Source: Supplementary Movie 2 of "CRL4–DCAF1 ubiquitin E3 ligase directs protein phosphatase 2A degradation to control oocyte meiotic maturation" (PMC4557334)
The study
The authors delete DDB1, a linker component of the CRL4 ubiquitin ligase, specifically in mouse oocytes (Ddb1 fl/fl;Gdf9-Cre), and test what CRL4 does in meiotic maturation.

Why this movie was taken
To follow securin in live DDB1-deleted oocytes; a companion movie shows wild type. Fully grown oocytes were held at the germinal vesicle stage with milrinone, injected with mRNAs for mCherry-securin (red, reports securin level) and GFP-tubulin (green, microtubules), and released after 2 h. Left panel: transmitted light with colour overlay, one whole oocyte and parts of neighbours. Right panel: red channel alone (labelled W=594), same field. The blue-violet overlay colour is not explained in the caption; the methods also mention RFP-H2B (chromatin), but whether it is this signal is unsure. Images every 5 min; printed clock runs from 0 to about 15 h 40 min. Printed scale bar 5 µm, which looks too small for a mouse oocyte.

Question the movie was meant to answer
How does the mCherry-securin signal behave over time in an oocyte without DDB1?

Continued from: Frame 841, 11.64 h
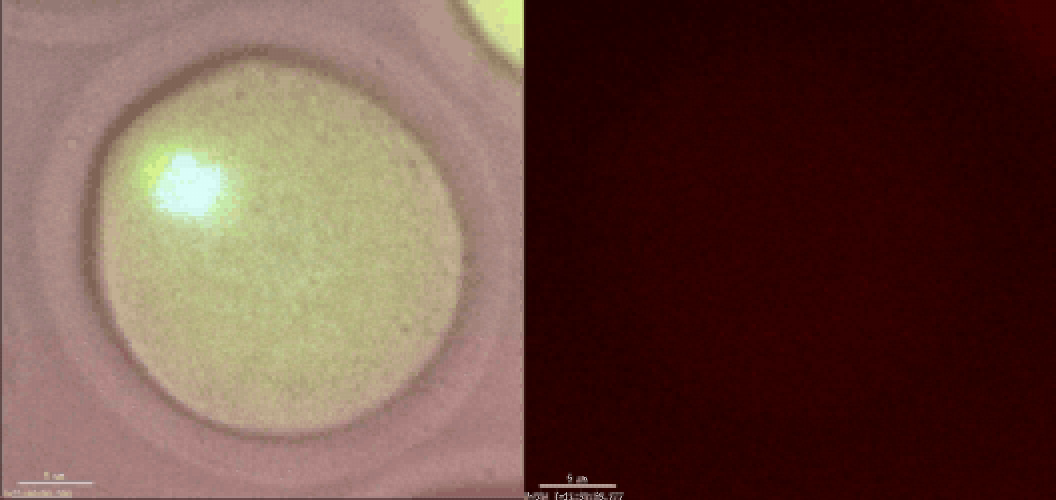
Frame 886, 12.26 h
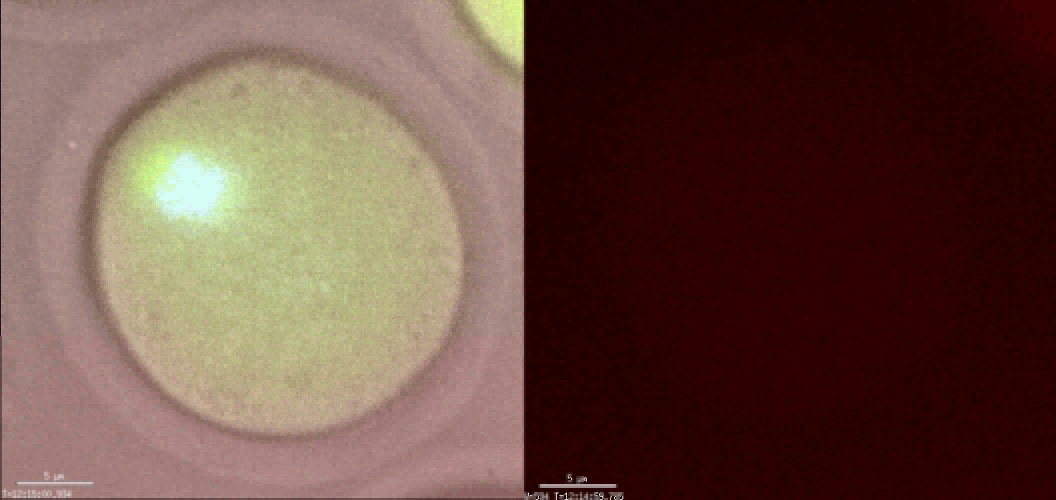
The oocyte remains undivided, apparently stalled in meiosis I with its chromosomes and spindle parked beneath the cortex. Over about 37 minutes the presumed chromatin stays a single lobed mass, moving no more than flicker. GFP-tubulin keeps its cap on the cortical side and its outline lengthens slightly toward the cortex, consistent with a spindle pointing at the membrane. In other studies, homologue separation and polar body extrusion follow anaphase onset well within this time. The stillness therefore makes it unlikely that the oocyte was already in a normal anaphase at 11.64 h, although separation along the line of sight could still be hidden in the saturated signal.

The cortex over the chromosomes slowly rounds out, its angular shoulder softening by 12.26 h, so tension there is probably easing rather than building toward a furrow.

mCherry-securin stays low, with no sustained change. The wild-type companion lost its securin and extruded a polar body by about 11.5 h on the same clock, so this oocyte now differs from it in dividing rather than in losing securin. The block probably lies at or after separase activation: cyclin B-CDK1, the enzyme itself, the cohesin it must cut or the spindle could each be at fault.

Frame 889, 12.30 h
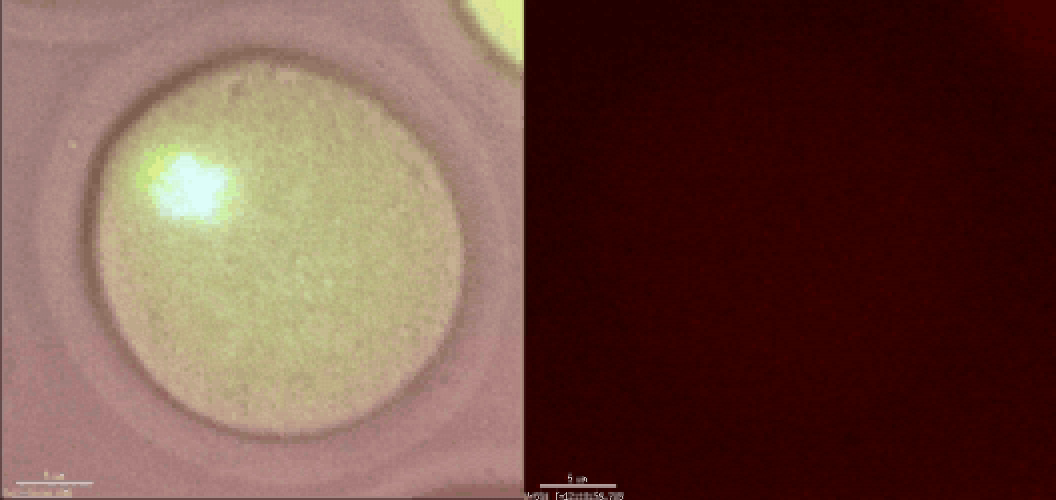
The oocyte has not visibly advanced over this single interval: it is still undivided, with its chromosomes and spindle parked beneath the cortex. The presumed chromatin keeps its place as one lobed mass, and GFP-tubulin still caps its cortical side. The cap looks thinner and patchier and the chromatin slightly broader, but both outlines turn blocky with coarser compression, so neither shows microtubule loss or homologues parting.

The persistence of a compact chromatin mass with associated microtubules suggests that CDK1 activity is now high, because in other oocytes a sustained fall in CDK1 leads to spindle disassembly and chromosome decondensation. Securin and cyclin B1 are normally destroyed together in mouse oocytes (PMC8280194). CDK1 may therefore have fallen only in part, or have fallen and risen again as it does on entry into meiosis II. Nothing in this movie reports cyclin B, so these cannot be told apart.

The cortical shoulder stays within its earlier fluctuation, with no furrow. mCherry-securin keeps its lowered level against the background.

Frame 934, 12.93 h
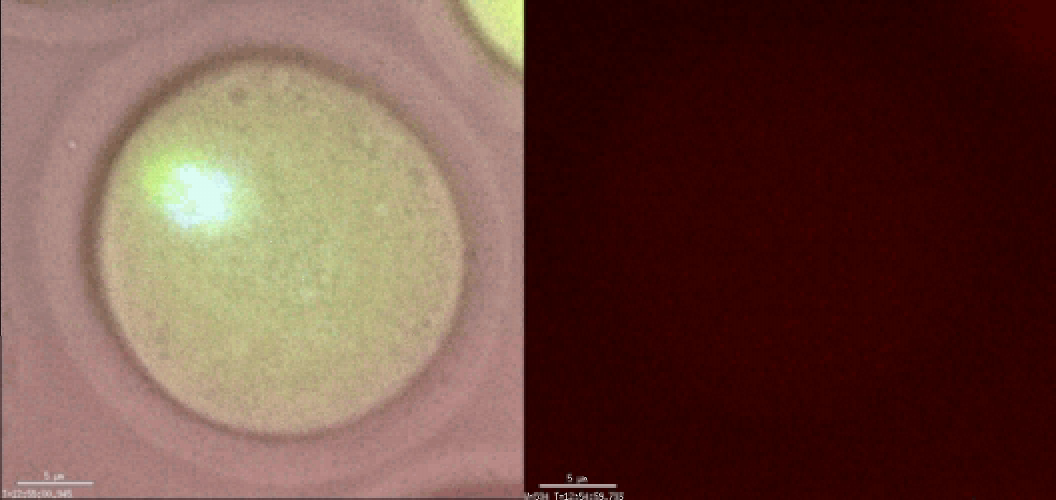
The oocyte is still undivided, with its spindle and chromosomes beneath the cortex, and the assembly now makes a very slight inward adjustment. The presumed chromatin creeps about 2-3% of the cell's diameter toward the centre, unevenly and mainly after about 12.5 h, while staying one compact mass. GFP-tubulin persists as a broad cap on its cortical side, so the patchiness at 12.30 h was not microtubule loss. The cap looks fuller, but a small tilt or focus change could do this without new polymerization.

The cortical shoulder continues to round out, without a furrow or polar body. Easing actomyosin tension could both smooth the membrane and let the spindle settle inward, but that link is a guess.

mCherry-securin stays at its low level, with no sustained change. The failure to divide therefore continues for more than two hours after securin fell, which argues against gross stabilization of securin as its cause. Residual securin bound to separase, remaining cyclin B or cohesin that resists cleavage could each block division, and the movie cannot choose between them.

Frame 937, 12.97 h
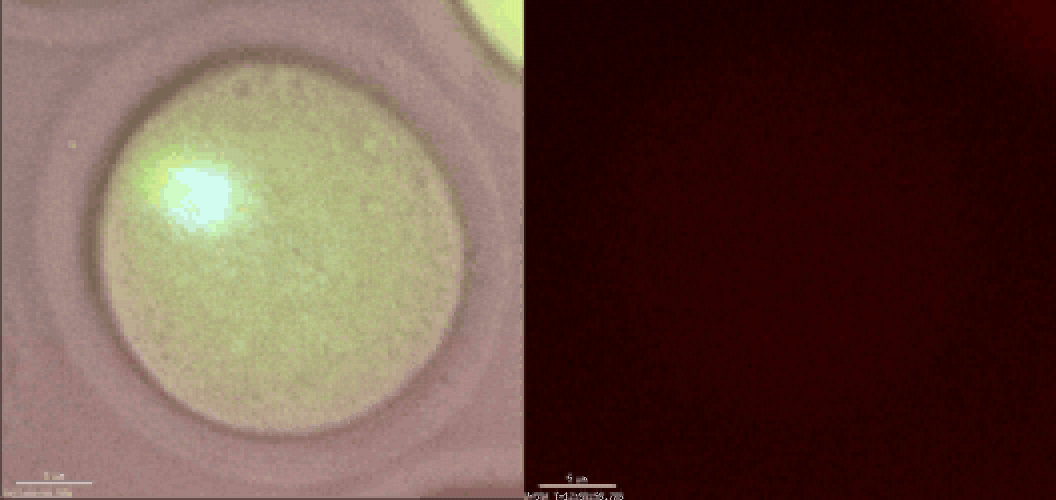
The oocyte has not visibly advanced over this single five-minute interval: it remains undivided, with its chromosomes and spindle held beneath the cortex. The presumed chromatin stays in place as one saturated mass, so the slight inward creep before 12.93 h does not measurably continue. Its smoother, more filled-in outline comes with coarser compression and is not evidence of chromosomes merging or decondensing. GFP-tubulin still caps the cortical side, consistent with a persisting spindle and probably with high CDK1 activity.

The cortex over the chromosomes looks marginally straighter again, within its earlier fluctuation. If real, this would mean that cortical tension is not easing as steadily as I suggested at 12.93 h, but there is no furrow or polar body.

mCherry-securin looks darker, but cell and background darken together while the difference between them holds. Securin therefore stays low, neither resynthesized nor lost further.

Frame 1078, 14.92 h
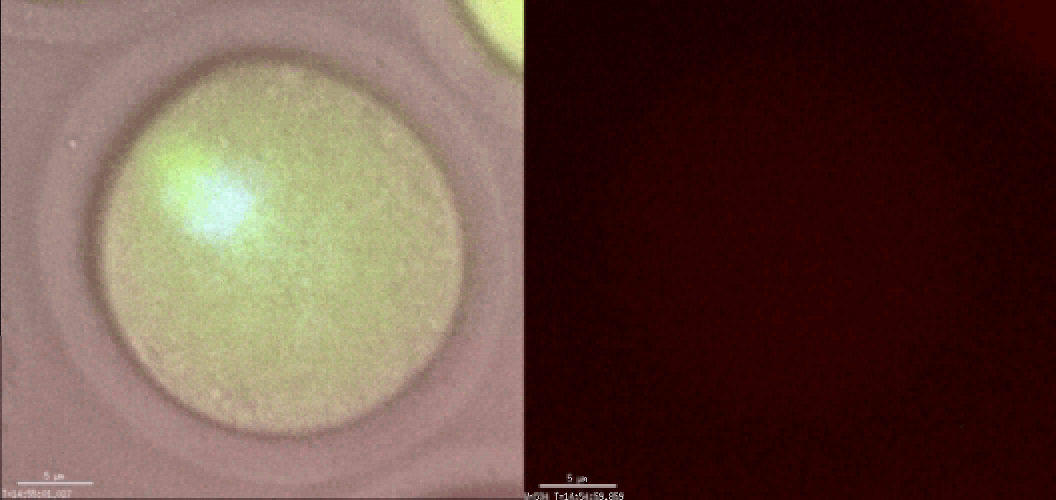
The oocyte remains undivided at almost 15 h, and its spindle now shows as an elongated body aimed at the cortex while its chromosomes settle slightly inward. The presumed chromatin moves about 5-7% of the cell's diameter away from the cortex, mostly before about 13.6 h, and slows to a stop by about 14.3 h. The earlier creep therefore did continue after the pause at 12.97 h. GFP-tubulin is strongest on the cortical side but now extends beyond the chromatin on both sides, its outline lengthening by about a fifth up to 14.3 h, with the chromatin near its middle. This is the arrangement of a bipolar spindle before anaphase. A tilting spindle coming into the image plane would explain the lengthening; true elongation without chromosome separation is also possible. Gradual dimming of the chromatin could be focus or bleaching and does not show decondensation.

A faint spot resembling the chromatin signal emerges from the cortical edge of the mass at about 13.3 h and stays near the cortical side of the tubulin as the mass moves inward, fading by 14.9 h. It might be a chromosome left near a pole, but it is too small to identify.

No furrow or polar body forms, and mCherry-securin stays low without a sustained change. The movie supports failure to divide more than four hours after securin fell.

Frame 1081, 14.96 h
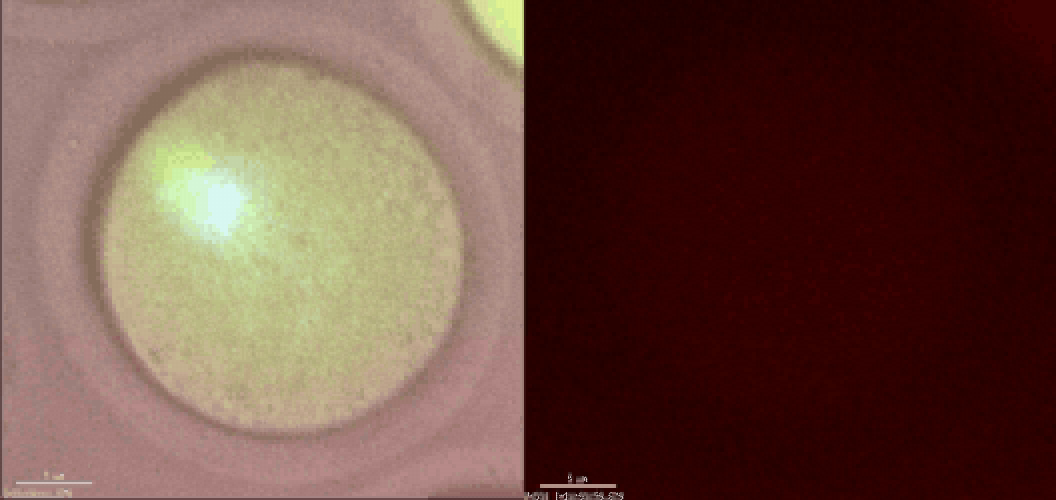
The oocyte has not visibly advanced over this single five-minute interval. It remains undivided, with its spindle and chromosomes held a short way inside the cortex. The presumed chromatin stays one compact mass, with any shift no larger than flicker, so the inward settling has not resumed. GFP-tubulin is still strongest on its cortical side, consistent with a persisting spindle and, probably, with CDK1 activity that is high at present.

Both signals look brighter and sharper-edged, but they turn blocky with coarser compression, so this shows neither microtubule growth nor chromosome compaction. If the chromatin brightening is real, focus would explain the earlier dimming better than bleaching, which does not reverse. The faint spot at the cortical side of the tubulin merges with the haze around the chromatin in this image, so it adds no support for a chromosome left near a pole.

The cortex stays smooth, without a furrow or polar body. mCherry-securin keeps its lowered level: cell and background brighten together here, which is not resynthesis. The failure to divide continues despite the earlier securin loss.

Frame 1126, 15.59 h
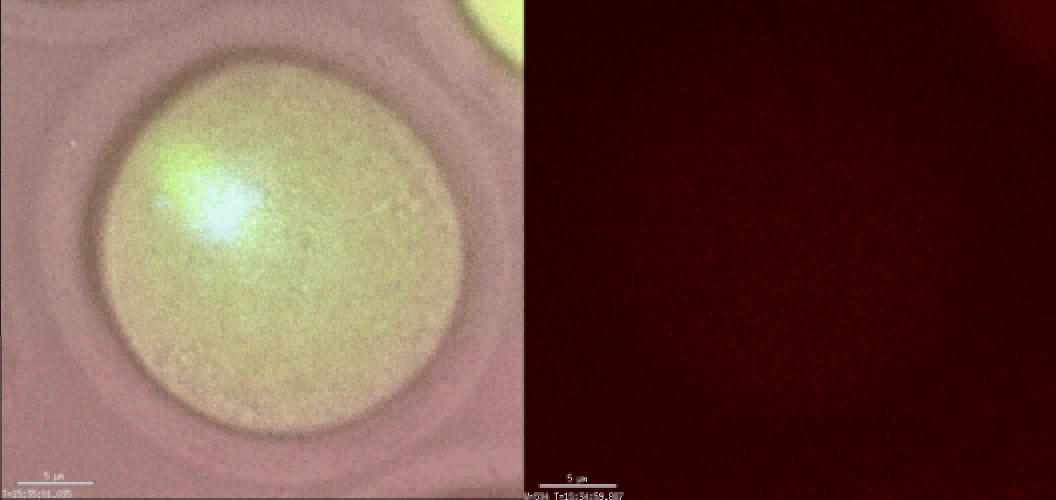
The oocyte is still undivided near the end of the recording and holds its spindle and chromosomes just inside the cortex. The presumed chromatin stays one mass, shifting by no more than flicker. By 15.49-15.59 h it looks slightly wider across the chromatin-tubulin axis, as a metaphase plate might, but saturation makes that uncertain. GFP-tubulin keeps its elongated outline aimed at the cortex, strongest on that side, consistent with a stable spindle and high CDK1 activity.

A faint chromatin-like spot is visible again near the cortical side of the tubulin from about 15.2 h and most clearly at 15.49-15.59 h, in nearly the place it held from 13.6 h. Its persistence makes a real object more likely, perhaps a chromosome near a spindle pole. Such a chromosome could engage the checkpoint, but it appeared only after securin had fallen, so it is unlikely to be the original cause of the block.

mCherry-securin stays at its low level and no polar body has formed. The oocyte therefore fails to complete meiosis I despite having lost about half of its reporter contrast hours before. Oocytes without separase likewise keep homologues joined and nearly always fail to extrude a polar body (PMC8629431), so a fault in separase action or in cohesin cleavage is a plausible explanation.

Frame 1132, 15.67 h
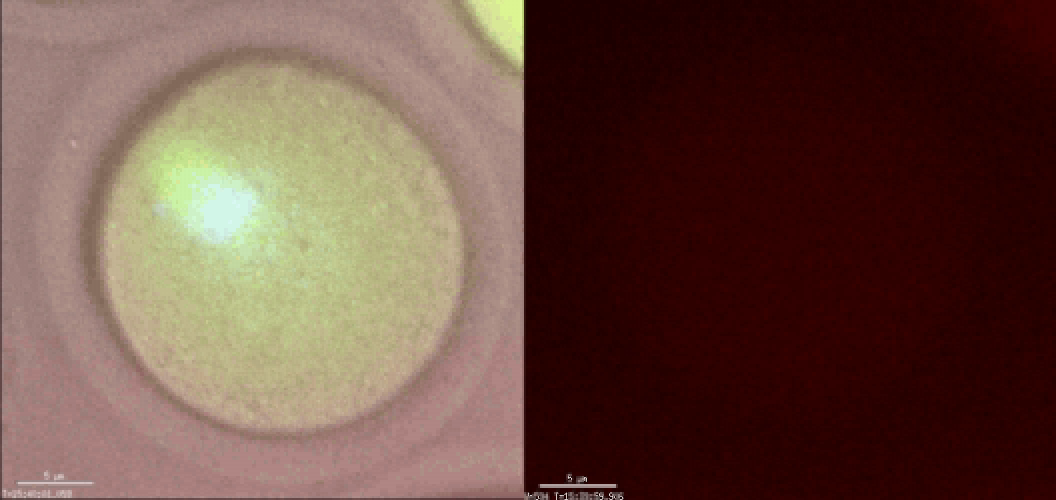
The oocyte ends the recording undivided, with its spindle and chromosomes still held just inside the cortex about 15 h 40 min after the clock started. The presumed chromatin remains one mass in the same place, and GFP-tubulin is still strongest on its cortical side, so the oocyte is in an M-phase state without having divided. The slight plate-like widening noted at 15.59 h is no longer clear, but the saturated, compressed signal cannot show whether chromosome alignment changed.

The small chromatin-like spot persists beside the cortical end of the tubulin. This supports a real object, possibly a misplaced chromosome, though the last images repeat a single time point and add only one observation.

mCherry-securin remains at its lowered level, its lost grain reflecting compression, and no polar body forms. The oocyte therefore lost securin between about 8 and 10.7 h but did not complete meiosis I in the five hours that followed. Loss of DDB1 has not prevented securin destruction in this cell; the fault more likely lies in residual cyclin B or securin, separase action, the cohesin it must cut, or the spindle and cortex.

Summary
Meiosis I ends when APC/C-Cdc20 destroys securin and cyclin B, freeing separase to part the homologues as CDK1 falls. This DDB1-deleted oocyte began with condensed presumed chromatin and probably no germinal vesicle (0 h). GFP-tubulin gathered around the chromatin by about 2 h, consistent with spindle assembly. Between about 3 and 8 h the assembly drifted to the cell centre as a haze, mostly out of focus, while mCherry-securin slowly accumulated and then held level. From about 8 to 10 h it moved on to the cortex opposite its starting side and sharpened. Securin fell over the same period, from about 8.3 to 10.7 h. From about 10.1 h the membrane above the chromatin flattened and kinked, but no furrow followed: the cortex rounded out by 12.93 h, and the chromatin settled slightly inward by about 14 h. GFP-tubulin then formed an elongated outline aimed at the cortex with the chromatin near its middle, consistent with a bipolar spindle. At 15.67 h the oocyte was still undivided. The likeliest reading is that it switched on securin destruction but did not separate its homologues or extrude a polar body; saturation and the view angle could hide separation.

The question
Answered for this oocyte. mCherry-securin rose by about a quarter over its first 5–6 h (focus may add to this), held a plateau until about 8.3 h, then fell to a little under half of its plateau contrast by about 10.7 h and stayed there. The neighbour's signal and this cell's cytoplasmic GFP-tubulin did not fall with it, so bleaching or display changes explain the loss poorly. In the wild-type companion, securin stayed near its plateau longer, fell mainly between about 11.3 and 11.7 h, and a polar body formed by about 11.5 h. Loss of DDB1 therefore did not prevent securin destruction here, and a polar body failed to form anyway. The decline was earlier and more gradual than in that one wild-type oocyte, and its remaining signal may be somewhat higher; one cell each and an unknown background level do not establish either difference.

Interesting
First, securin loss was uncoupled from division (8.3–15.67 h). Separase-null mouse oocytes also keep homologues joined and mostly fail to extrude a polar body (PMC8629431), and cyclin B-CDK1 alone can hold separase inactive (PMC12017502). A guess is that missing CRL4 leaves a substrate that restrains separase or protects arm cohesin. A phosphatase is one candidate, since cohesin must be phosphorylated to be cut and PP2A is thought to remove that phosphate (PMC8629431). A separase biosensor, cyclin B1 imaging and chromosome spreads would separate these. The uncoupling is clear; its cause is not.

Second, the cortex above the chromatin flattened just as securin reached its minimum, then relaxed (about 10.1–12.93 h). This could be an abortive exit attempt: in other mouse oocytes falling CDK1 drives actin-dependent protrusion (PMC6168559), and a partial fall might give only a kink. The shape change is clear, the cause a guess. Imaging actin with cyclin B1, or adding a CDK1 inhibitor at 10 h, would test it.

Third, a chromatin-like spot left the edge of the mass at about 13.3 h and stayed near the cortical side of the tubulin, faintly at times, to 15.67 h. It could be a chromosome misplaced during the prolonged hold. Appearing hours after securin fell, it is unlikely to have started the block. Confidence is low; confirmed H2B and kinetochore imaging would identify it.

